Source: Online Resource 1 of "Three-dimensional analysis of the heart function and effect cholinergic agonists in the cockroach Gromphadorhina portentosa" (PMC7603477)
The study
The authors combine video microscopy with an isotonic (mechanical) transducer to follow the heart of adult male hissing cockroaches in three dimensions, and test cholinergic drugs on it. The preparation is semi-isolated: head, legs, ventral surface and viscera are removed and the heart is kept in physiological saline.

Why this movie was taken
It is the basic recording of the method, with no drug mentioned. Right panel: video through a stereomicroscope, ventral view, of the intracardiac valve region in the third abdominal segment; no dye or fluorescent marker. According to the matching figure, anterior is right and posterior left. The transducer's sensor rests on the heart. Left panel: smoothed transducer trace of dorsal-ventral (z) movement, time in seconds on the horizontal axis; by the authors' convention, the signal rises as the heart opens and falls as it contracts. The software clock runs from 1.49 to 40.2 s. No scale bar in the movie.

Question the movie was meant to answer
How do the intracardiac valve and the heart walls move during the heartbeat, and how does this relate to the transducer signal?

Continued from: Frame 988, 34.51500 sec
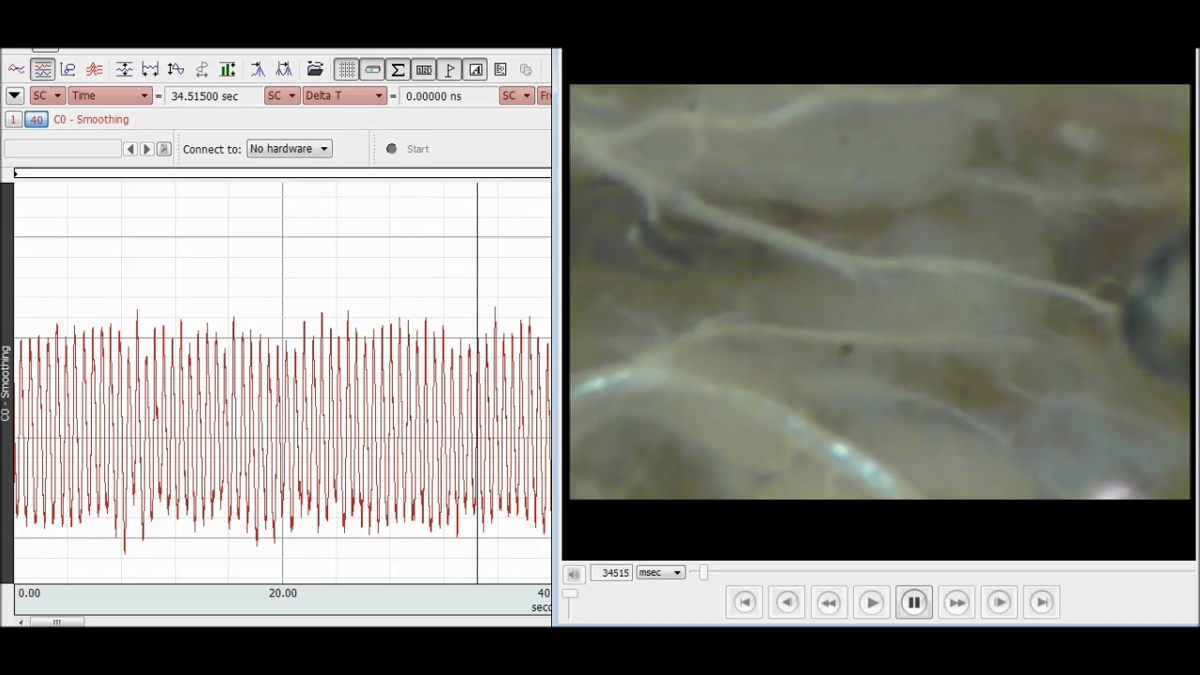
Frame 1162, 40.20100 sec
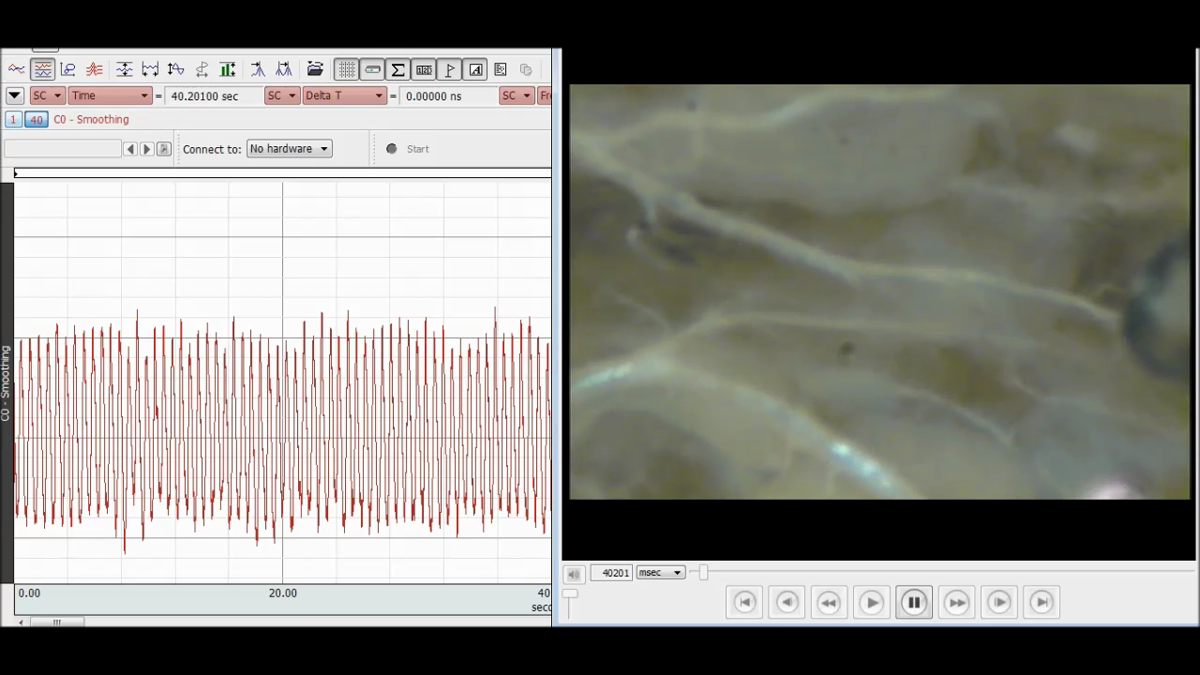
The heart ends the recording with the same rhythm and stroke; the strands and silvery trachea swing about nearly the same places as at 34.5 s, and the trace keeps its usual range. It is now early in reopening, so the strands lie closer together than at 34.5 s.

This beat repeats the same order. The strands part mostly in a quick step up to about 39.65 s, and the pale tissue flips forward when they are widest. While it lies forward, with the posterior space open until about 39.97 s, the strands do not hold their distance but close steadily, by about a quarter in all. They are closest around the moment the tissue returns, at about 40.09 s, and are now parting again.

The forward phase is therefore contraction, and the return comes at its end. If the pale tissue is the valve, it opens toward the head as the wall begins to squeeze, stays open through ejection and falls back as the heart starts to refill, which would limit backflow. Depth movement could alter the measured spacing, but it would have to do so in the same way in every beat. Separate valve flaps and hemolymph flow remain unseen.

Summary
The cockroach heart is a muscular dorsal tube. In insects generally, its contraction drives hemolymph forward, while elastic suspension and alary muscles help reopen it. Here it beats without a visible pause from 1.49 to 40.2 s, about once every 0.65 s (roughly 92 beats per minute), although the head and legs are gone. Local pacemaking in cardiac muscle or remaining cardiac nerves is therefore sufficient.

In each beat the two long strands along the heart part by about 20 px from their narrowest, roughly 30%, and close again. At their widest, pale tissue, probably the intracardiac valve, flips toward the sensor in less than 0.1 s and uncovers a dark posterior space (2.04 s). It stays forward for about 0.3 s while the strands close, snaps back at their narrowest, and its rounded front then creeps forward as they part (8.93 s). Contraction also tugs neighboring tracheae inward and slightly backward.

The stroke continues through a sideways shift of the whole tissue bed that begins near 18 s, peaks at about 23–26 s, partly reverses from about 26.3 s and settles by about 30 s. A smaller offset remains at the end, without an obvious lasting change in rate or trace amplitude.

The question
The movie answers most of the question. Although the trace is compressed, each of its cycles can be set against the video clock to within about 0.1 s, and the relation repeats in all 59 beats. Trace crests, the authors' sign of an open heart, coincide with the widest strand spacing and the forward flip; troughs coincide with the narrowest spacing and the return. So the side walls and the dorsal-ventral axis open and close together, and the pale tissue lies forward during contraction and back during refilling. The authors' untreated control in Online Resource 2 shows a similar order: a pale strip crosses the vessel while its bordering strands part and is gone while they close.

This fits a valve opened by forward flow in systole and closed in diastole, as described in the fly heart (PMC11925464). It does not prove it: I could follow no separate flaps, hemolymph flow is not visible, the strands are only a proxy for the wall, and movement in depth could alter the apparent spacing.

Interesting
1. The whole tissue bed shifts sideways from about 18 s, by about a quarter of the strand spacing, and gives back about half from about 26 s, while the sensor hardly moves. The trace runs slightly low from about 18 to 20.5 s. Slow tension in alary or residual body-wall muscle could do this, as could slippage. I am confident of the shift but not its cause. Simultaneous muscle electromyography and cutting selected attachments could distinguish them.

2. The pale lobe creeps forward during reopening, before it flips. If it is the closed valve, filling behind it may be pressing it forward, but a wall fold could do the same. The movement is certain, its cause a guess. Tracer particles in the hemolymph, filmed at higher speed, would show whether flow stops at the lobe and starts at the flip.

3. The unusually deep trace dip near 8.3 s has no matching extra narrowing of the strands. It may be one stronger contraction in the dorsal-ventral direction, or a change in sensor contact; my confidence is low. Recording the cardiac electrical signal with transducers at two segments would show whether such beats are real and spread along the heart.

